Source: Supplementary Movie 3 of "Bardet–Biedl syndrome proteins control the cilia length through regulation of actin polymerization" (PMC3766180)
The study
The authors compare primary kidney medullary cells from wild-type mice and from mice lacking Bbs4 or Bbs6, two genes linked to Bardet–Biedl syndrome, a disorder of primary cilia. They examine cell behaviour, the cytoskeleton and cilia.

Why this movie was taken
It is one of three movies (1–3) cited for the basic description of how non-confluent primary kidney cells behave in culture. Cells were plated for 12 h in six-well plates before filming. The movie is a single greyscale transmitted-light panel (it looks like phase contrast), with no fluorescent marker, no added drug mentioned, and no printed label, clock or scale bar. The methods give one frame every 10 min with a ×63 objective; total duration is not stated. The file's caption does not give the genotype: it could be wild-type, Bbs4 null or Bbs6 null, so none should be assumed.

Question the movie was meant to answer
How do these cells move, change shape, extend protrusions, divide and attach to the substrate over time, and does this depend on genotype?

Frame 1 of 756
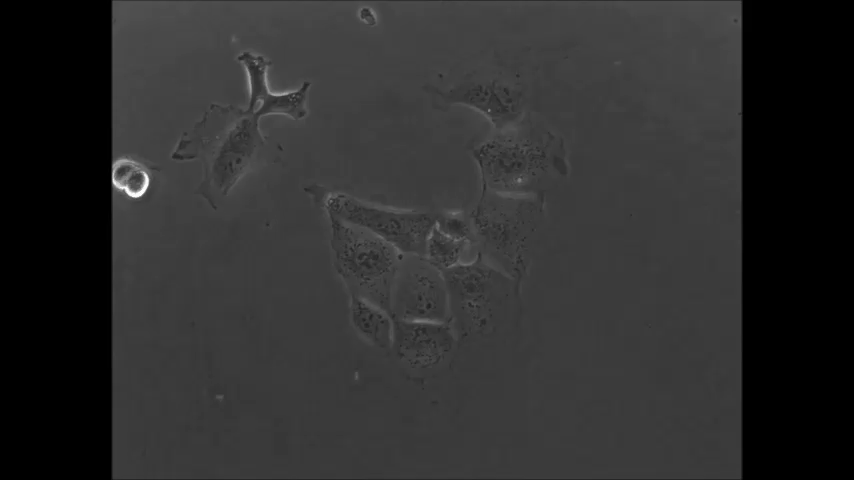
Primary kidney medullary cells, largely epithelial, are settling on a rigid substrate about 12 h after plating. With free space around them, such cells normally push out actin-driven lamellipodia, grip through integrin adhesions and use myosin contraction to pull in the rear, while cadherin junctions hold neighbours together. To divide, they loosen their grip, round up, split and respread. The movie follows these behaviours over time; BBS4 and BBS6 may influence them through the cytoskeleton, but the genotype here is unknown and cilia cannot be resolved.

At this moment most cells are attached and have already formed a cohesive island of roughly ten, very flat, with granular cytoplasm around the nuclei and tight shared borders. Its outer cells face open substrate with thin margins, and one at a corner extends a short protrusion. Apart from the island, a well-spread cell carries a broad, ragged lamella, probably ruffling at its dark folds. Touching it, a thicker, narrower cell is drawn into arms with concave edges, which suggests tension between a few adhesion sites. Nearby, two rounded, refractile bodies pressed together have little substrate contact; they could be daughters finishing cytokinesis or two poorly attached cells, and only respreading or continued rounding will tell.

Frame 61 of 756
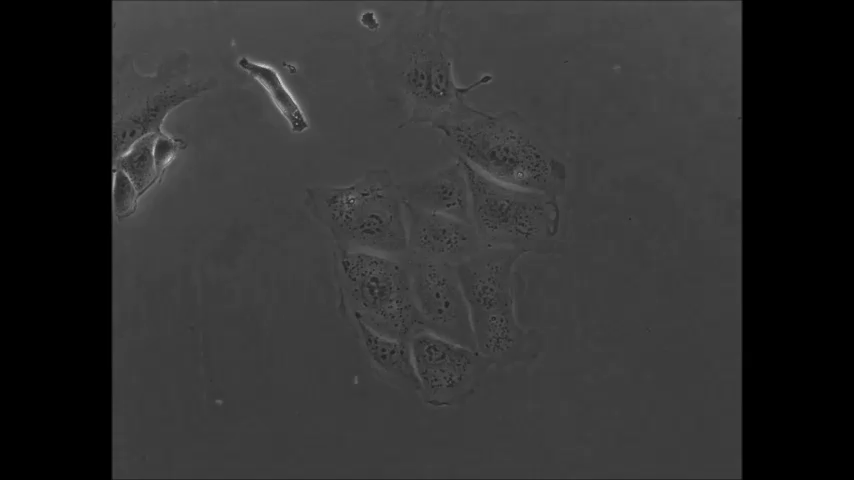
Attachment and cohesion now dominate. The rounded pair was viable: a third rounded body appears beside it, then the group flattens rapidly into a patch of cells with tight borders. This fits either post-mitotic respreading or late attachment. The third body may be a new daughter or a cell previously hidden, as no cleavage was seen.

The broad-lamella cell moves toward this patch, draws out its link to the armed cell into a thin tether and loses it, then settles against the patch and spreads again. Adhesion to its new neighbours probably helps hold it there. Once detached, the armed cell pulls in an arm and becomes a thick spindle that hardly travels, as expected if contraction acts between adhesions at its two ends.

The island stays joined while its heaped central cells flatten into the sheet and its lower margin advances. The uppermost cell shifts and leaves a knobbed process that thins and then shortens, probably a slowly releasing tail.

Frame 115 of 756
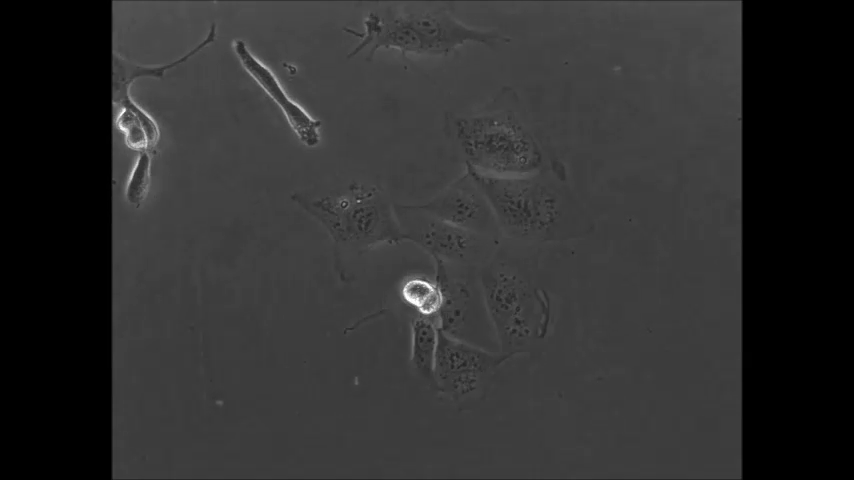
Cohesion gives way to local release. An island cell on the free edge loses its spread area within a few pictures: still flat and nucleated at frame 85, it narrows by frame 91, is a thick body held at its ends by frame 97, then becomes a refractile ball, two-lobed by frame 115. Myosin contraction with adhesion loss probably drives this. The file holds each picture for six frames, so at one picture per 10 min the change takes well under an hour, which suits mitotic rounding; the lobes suggest cytokinesis, but they are unequal, so detachment or death with blebbing remains possible. A thin strand beside the ball is a drifting fibre, not a retraction strand, because it lies well away from the island one picture earlier. The cell's neighbours have not closed the gap; the one above bows its edge inward, as if under tension.

The uppermost cell, apparently binucleate, stretches its link to the island into a fine tether, breaks free between frames 97 and 103, then elongates and puts out spiky processes: a shift from sheet member to solitary migrator.

The side patch also loosens. Its broad cell extends long, thin arms while one companion rounds into a similar two-lobed body and another separates. The lone spindle lengthens in place, its ends still apparently anchored.

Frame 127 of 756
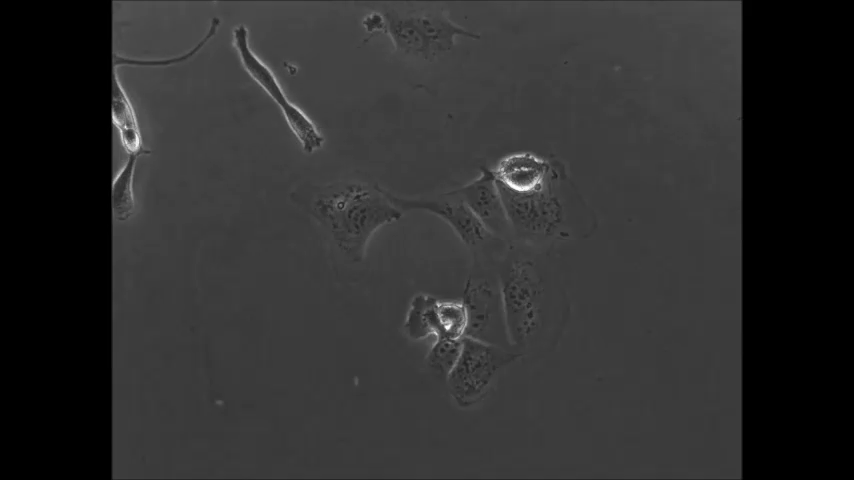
Division now looks like the better explanation for the edge cell that rounded up. Its lobes regain grip: thin lamellae appear around the ball by frame 121, and by frame 127 one part has spread as a flat, ragged-edged cell while its partner stays compact and refractile against the island. This fits two daughters respreading at different speeds and argues against death, though no furrow was clearly resolved.

The large cell at the island's upper edge, still flat at frame 121, is a refractile ball by frame 127, held by a short strand at its old corner. Such fast rounding, within a single picture, suggests mitotic entry, with adhesions released and the cortex stiffened by actomyosin. The line across it could be a metaphase plate, but contraction or injury is not excluded.

The island's outlying cell holds its contact, but the link has narrowed to a strap between deeply arched edges, probably under tension. The solitary binucleate cell withdraws its spikes and shortens its tail, while the lone spindle thins at its waist.

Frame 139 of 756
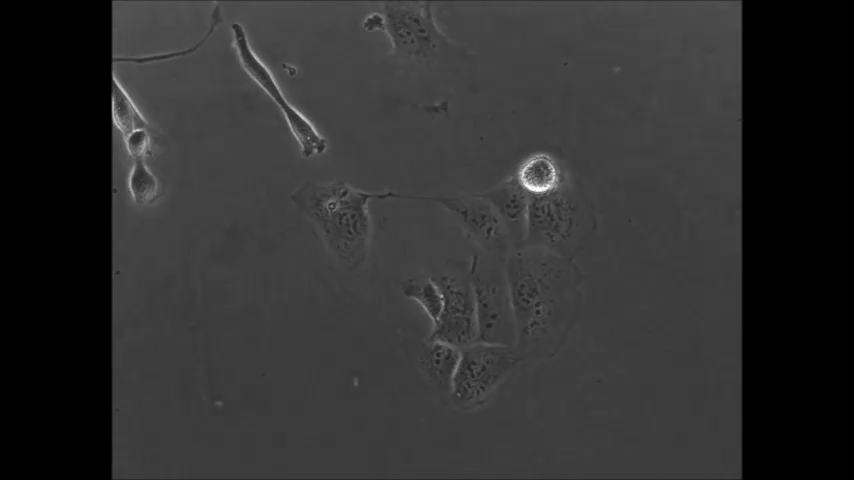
Respreading at the free edge restores cohesion, strengthening the case for division. The compact, refractile partner flattens by frame 133 and by frame 139 has become a granular sheet cell with tight borders, so it is viable. Its presumed sister, which had gripped first, instead narrows to a strip and then shortens into a small crescent against it, perhaps because its new adhesions are weak.

The rounded upper cell has lost its anchoring strand and drawn into a smooth sphere. The line across it is gone by frame 133 without a visible furrow, so either it was no metaphase plate or the plate has turned out of view. At one picture per 10 min, with each picture held for six frames, the cell has been round for only about 20 to 30 min, so ordinary mitosis remains a good explanation; separation into daughters would decide.

The outlying cell's strap thins to a thread while its arched edge straightens, as expected if tension across the link falls. Facing island cells appear to spread into the arch, and the outer margin also advances. The solitary binucleate cell replaces its side tail with a broad, thin lamella.

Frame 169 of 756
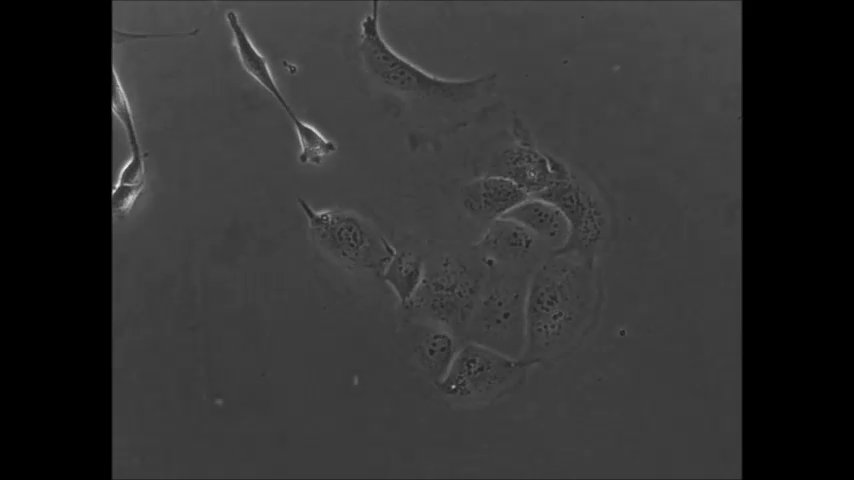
Division is now clear for the upper island cell. The sphere elongates slightly by frame 145 and is two equal, refractile daughters by frame 151. At one picture per 10 min it stayed round for about 30 to 50 min, so nothing suggests delayed mitosis. Both daughters then regrip quickly: by frame 163 one sends a pointed lamella into open space while its sister spreads at the margin, and by frame 169 both are flat within the island, with arched borders against displaced neighbours. Cleavage to flat thus takes about half an hour.

The outlying cell's thread snaps between frames 145 and 151, leaving a forked stub. The cell then turns toward the island's free edge, where the small crescent cell spreads outward to meet it, restoring contact by a different route.

The binucleate cell now has a taut, concave rear and a broad lamella facing the island, suggesting front–rear polarity. The spindle's lower end fans into a foot as its neck thins.

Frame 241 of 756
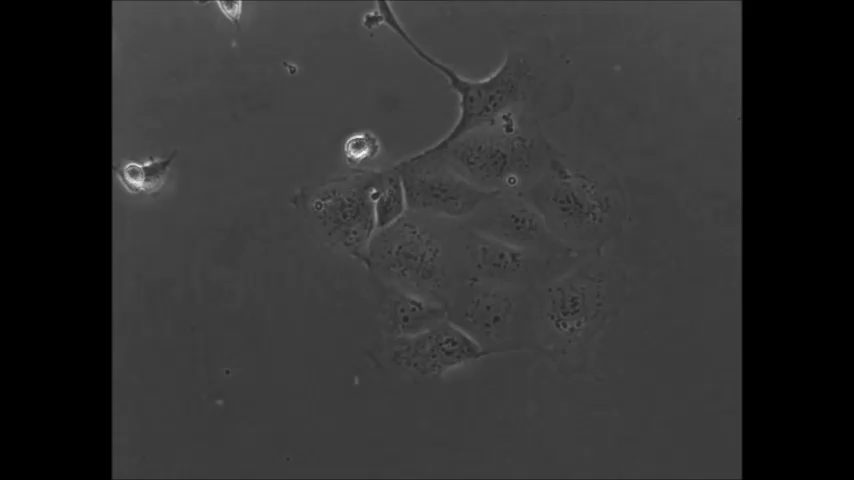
Adhesion and spreading turn the open, C-shaped island into a closed sheet. Cells on both sides of the central bay spread into it until they meet around frames 205–217, and the new daughters' arched borders relax as they flatten. The crescent cell stays narrow between brighter borders, probably compressed by its neighbours.

The binucleate cell's front reaches the island and its body follows, so by frame 241 it has rejoined. Its rear adhesion still holds, drawing out a long tail, while the smooth concave edge running down to the sheet suggests actomyosin tension shared across the new contact.

The spindle's neck breaks by frame 181. Both parts remain active, so what I called one cell was probably two joined end to end, perhaps sisters, although a shed anucleate fragment is possible. The upper part shortens and slides to the field's border, where only its tip still shows; the lower creeps toward the island, then rounds between frames 217 and 241. One cell of the pair at the far side also rounds. Mitosis or detachment could explain either.

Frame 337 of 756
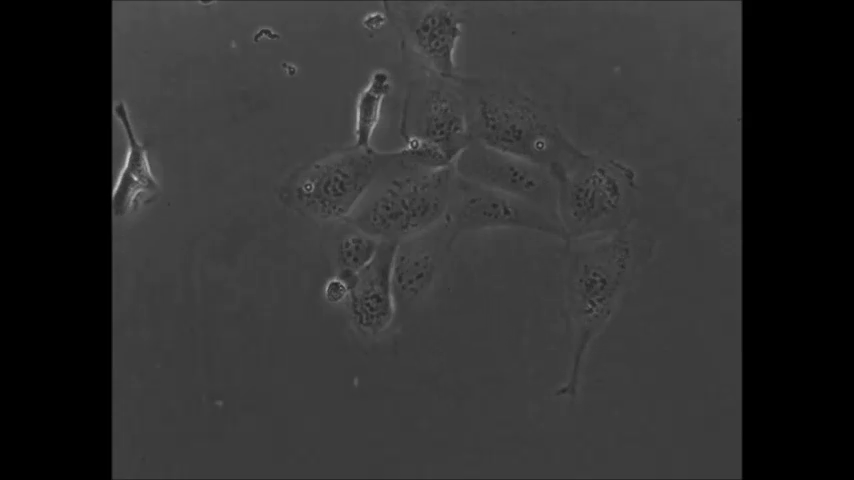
The closed sheet proves temporary: its cells keep moving and trading neighbours, and its lower side reopens. The large outer cell pulls away from the lower cells, narrowing into a tail as its body shifts upward. A smooth arch forms beneath the central cells, suggesting tension along their free edge.

The binucleate cell's rejoining was brief. By frame 257 its concave edge has given way; it then elongates, loses its old rear tail between frames 307 and 319, and moves off with only a thin link to the island. A sheet cell spreads a thin lamella into the space it leaves. The crescent cell is squeezed toward the free edge, while cells on either side of its former place come together.

Mitosis now looks unlikely for the rounded spindle fragment: it re-elongates without visible daughters and stays as a thick club with a narrow foot on the island's edge, probably held by cell contact more than by substrate grip. The rounded far-side cell also respreads. A small rounded body with a smooth, paler sphere attached crosses the open substrate from frame 313 and comes to rest against the lower cells by frame 337. It never spreads on the way, so it is probably a drifting, blebbing cell or fragment.

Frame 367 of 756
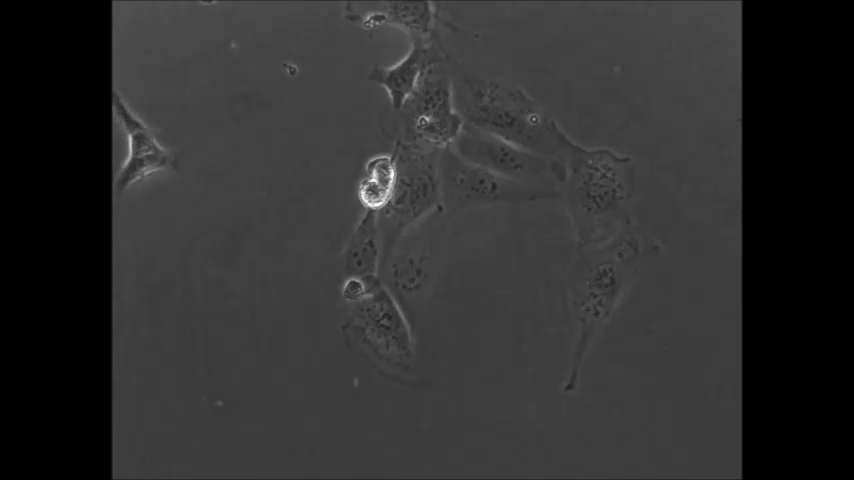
Mitotic rounding, probably followed by cytokinesis, now reshapes the island's outer edge. The large outlying cell there is flat at frame 343, contracts into a thick spindle by frame 349 and is a refractile ball by frame 361, still tied to its surroundings by a strand at each end. By frame 367 it has two similar lobes separated by a deep cleft, as expected if an actomyosin ring is dividing it. Flat to cleft takes about 40 min at one picture per 10 min, close to the roughly 50 min of the earlier upper island cell, though blebbing is not excluded until both lobes respread.

The contracting cell draws its link to the club-shaped cell into a thin tether, which is lost by frame 361. Rather than detaching, the club flattens into a star with concave edges against the upper island cells. It can therefore grip the substrate, so I probably overstated its dependence on cell contact.

The lowest cell elongates and fans a thin lamella into open space, while the small rounded body beside it stays unspread. The outer cell on the opposite side keeps its anchored tail.

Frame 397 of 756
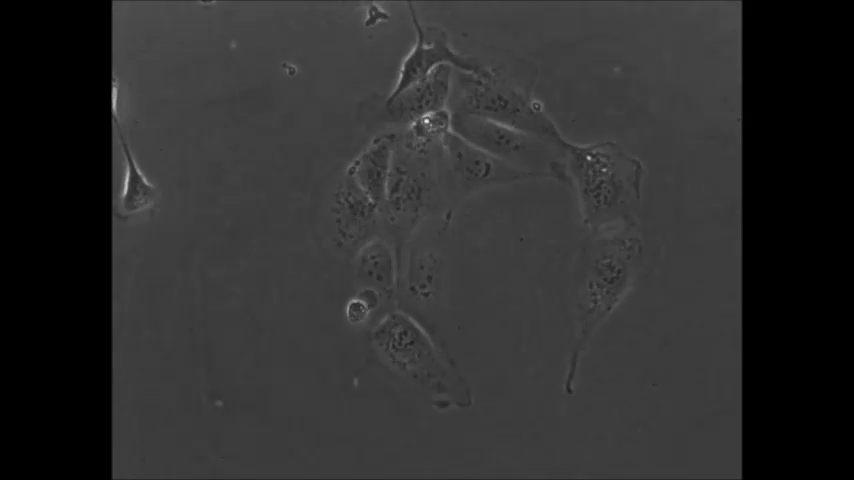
Division of the outer-edge cell is now confirmed: both lobes respread as similar, viable daughters, which rules out simple blebbing. By frame 373 they have lost much of their refractility and are joined at a narrow waist. The lower daughter regrips sooner, fanning onto open substrate by frame 385, while its sister stays thicker until about frame 391. By frame 397 both are flat and share a border with the island. The small dense dot at the outer end of their common border is probably not a midbody remnant: the mother carried a similar refractile granule while still flat and while rounding, so the daughters most likely inherited it.

The star cell stretches again as its upper neighbour leaves the field, drawing their contact into a thin tether. It also sends an arm across the island cells, probably balancing tension between several attachments.

The lowest cell elongates away from the island, keeping only a narrow link, while the rounded body stays with the cells behind. The crescent cell, already squeezed between its neighbours at the island's upper junction, contracts into a bright, compact mound. This small presumed daughter of the first division is probably being crowded off the substrate. The outer cell's tail stays anchored.

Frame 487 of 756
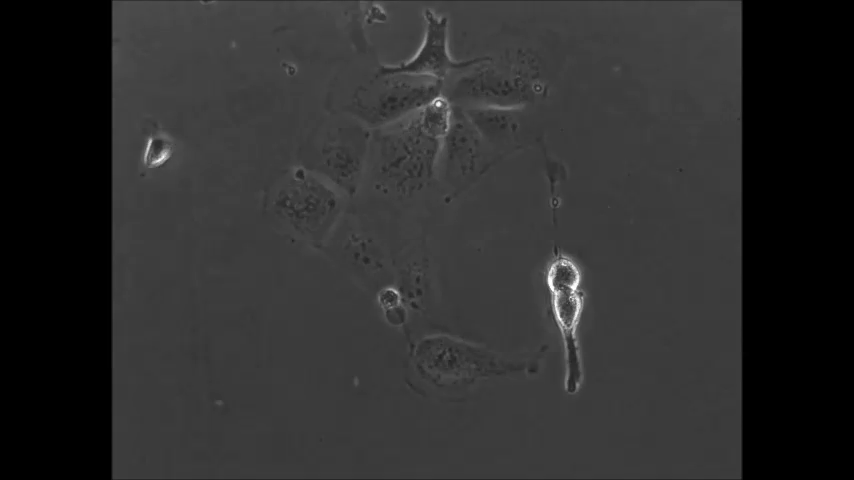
Tension now overcomes adhesion at the far outer edge. The two cells there stay flat and joined until the upper one narrows, with a concave edge, at frame 469; it is a refractile wedge at frame 475 and a ball at frame 481, drawing out a strand to the island, while its partner is still flat. Only at frame 487 does the partner also thicken, so two refractile bodies sit end to end above a thickened, still-anchored tail and a beaded retraction strand. Mitotic rounding with anchors retained or contraction-driven loss of grip could explain each cell; no furrow is clear.

The daughters of the earlier division stay viable and well spread, advancing outward with the inherited granule between them. The lowest cell apparently reverses polarity: its former front narrows into a tail while a broad lamella forms opposite.

The star cell loses its upper tether by about frame 412 and becomes three-armed, still gripping several sites. The compact junction cell neither divides nor leaves, favouring squeezing over detachment. A far-side cell parts from its companion, stays a lone ball at frames 427–439 and then respreads undivided. The small rounded body, still carrying its smooth, bleb-like sphere, never spreads, so it may be dying.

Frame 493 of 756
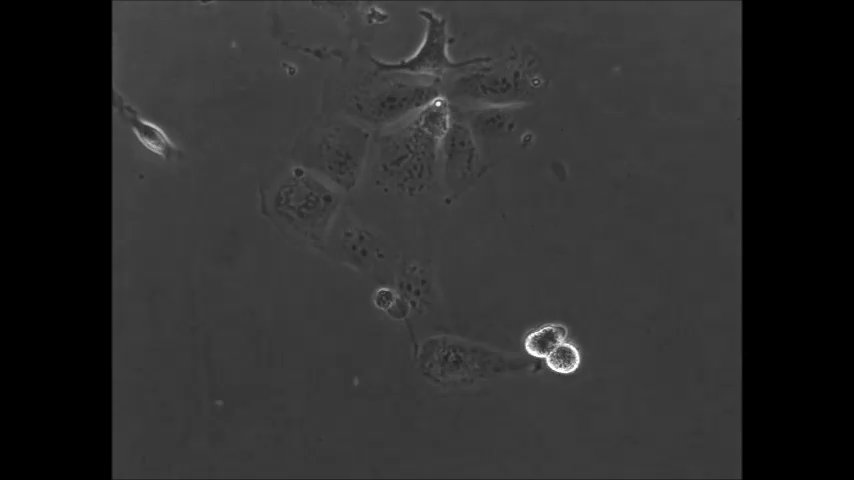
Cell-substrate adhesion at the far outer edge now fails almost completely. Within one picture, about 10 min, the two joined cells lose both the strand to the island and the long tail that had held them, and become thick, refractile balls. They end up partway toward the tail's old anchor and against the lowest cell's narrow end, so stored contractile tension probably pulled them in as the other attachments let go.

The two bodies remain pressed together, so their mutual contact outlasts their grip. One is smooth and spherical; the other is two-lobed with a thin-rimmed bulge, probably a bleb. Mitotic rounding, late cytokinesis or injury-related detachment could all explain this; respreading would show viability. In other cells, entry into mitosis weakens adhesion to the matrix while strengthening adhesion to neighbours (PMC10104879), which would fit a pair that lets go together yet stays joined.

Across the field, the lone compact cell has elongated into a spindle with a long process, so its rounding was reversible. The island barely changes, showing that the adhesion loss is local.

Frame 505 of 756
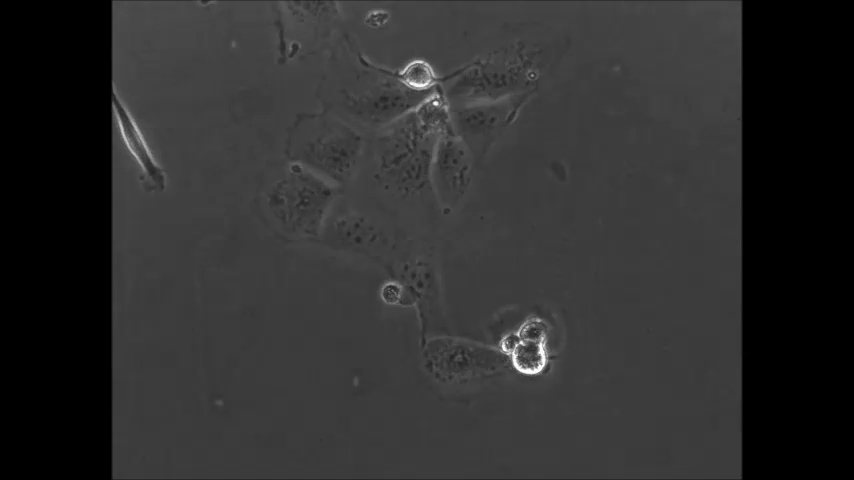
Substrate grip returns at the far outer edge while another cell loses it. The detached pair becomes three unequal bodies by frame 499, and by frame 505 a thin, ragged lamella surrounds the upper, now less refractile body. At least one cell is therefore probably viable and regripping, which weakens the injury reading; the small third body could be a daughter, a bleb or a fragment, as no furrow was seen. The cluster also shifts toward the lowest cell as that cell's narrow end shortens, perhaps pulled through their contact.

The star cell withdraws its upper arm and contracts to a low mound by frame 499, then becomes a refractile sphere by frame 505, still tied by its two side arms. This suggests mitotic rounding with anchors retained, but contraction alone is possible until daughters appear.

The lone spindle lengthens and plants a ragged foot, while an island cell on the opposite margin spreads a lamella outward.

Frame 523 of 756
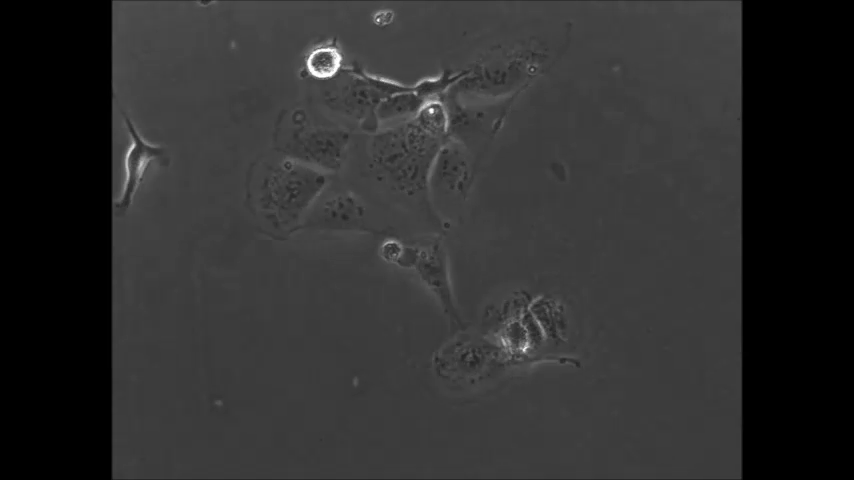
Mitosis is confirmed for the star cell. Its sphere cleaves into two equal daughters by frame 511, still tied to its retained side arms. By frame 517 each daughter is lens-shaped along one arm, so the inherited anchors probably guide respreading. By frame 523 both have flattened into a strip along the island's edge, and one appears to spread a granular lobe among the cells below.

A cell at the field's upper border contracts, contacts a daughter's arm and becomes a refractile ball by frame 523. Mitotic entry or loss of grip could explain this.

The detached outer cluster respreads body by body until only one part stays bright. At least two granular cells, possibly three, now share tight borders, so lethal injury is unlikely; division remains unproven. A long process reappears beside them, its owner unclear.

The island's lower cell narrows toward the lowest cell with a concave side, suggesting tension, while the lone spindle branches into three arms and so gains new anchorage directions.

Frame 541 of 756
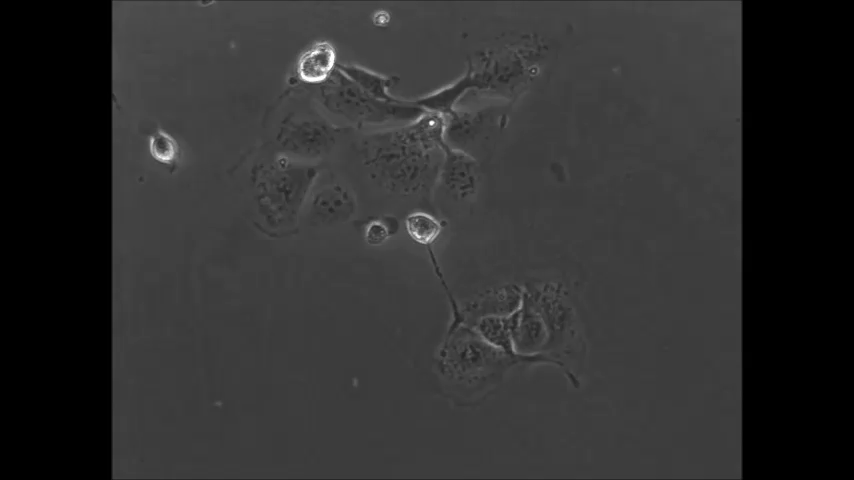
Adhesion loss now appears through contraction at two separate places. The cell bridging the island and the outer cluster thickens by frame 529, then becomes a refractile body by frame 541, still tied to the cluster by a long, beaded tether. Mitotic entry would explain this fast rounding with an anchor retained, but tension-driven loss of grip is equally possible until daughters appear.

The lone spindle's new arms gave only brief anchorage: it retracts them, its last foot releases after frame 535, and it rounds closer to the island, perhaps recoiling toward its remaining contacts.

The rounded upper cell becomes oval with a bubbling margin by frame 535. Cortical blebbing or elongation before cleavage could cause this; no furrow is clear.

The outer cluster instead completes its recovery, flattening into granular cells with tight borders. Besides the lowest cell it now holds four flat, granular territories separated by bright borders, where only two cells had detached. With no other cell seen to join, each of the two most likely divided while rounded, although neither furrow was resolved. The star cell's daughters thicken and draw apart along their strip, one sending an arm down between island cells.

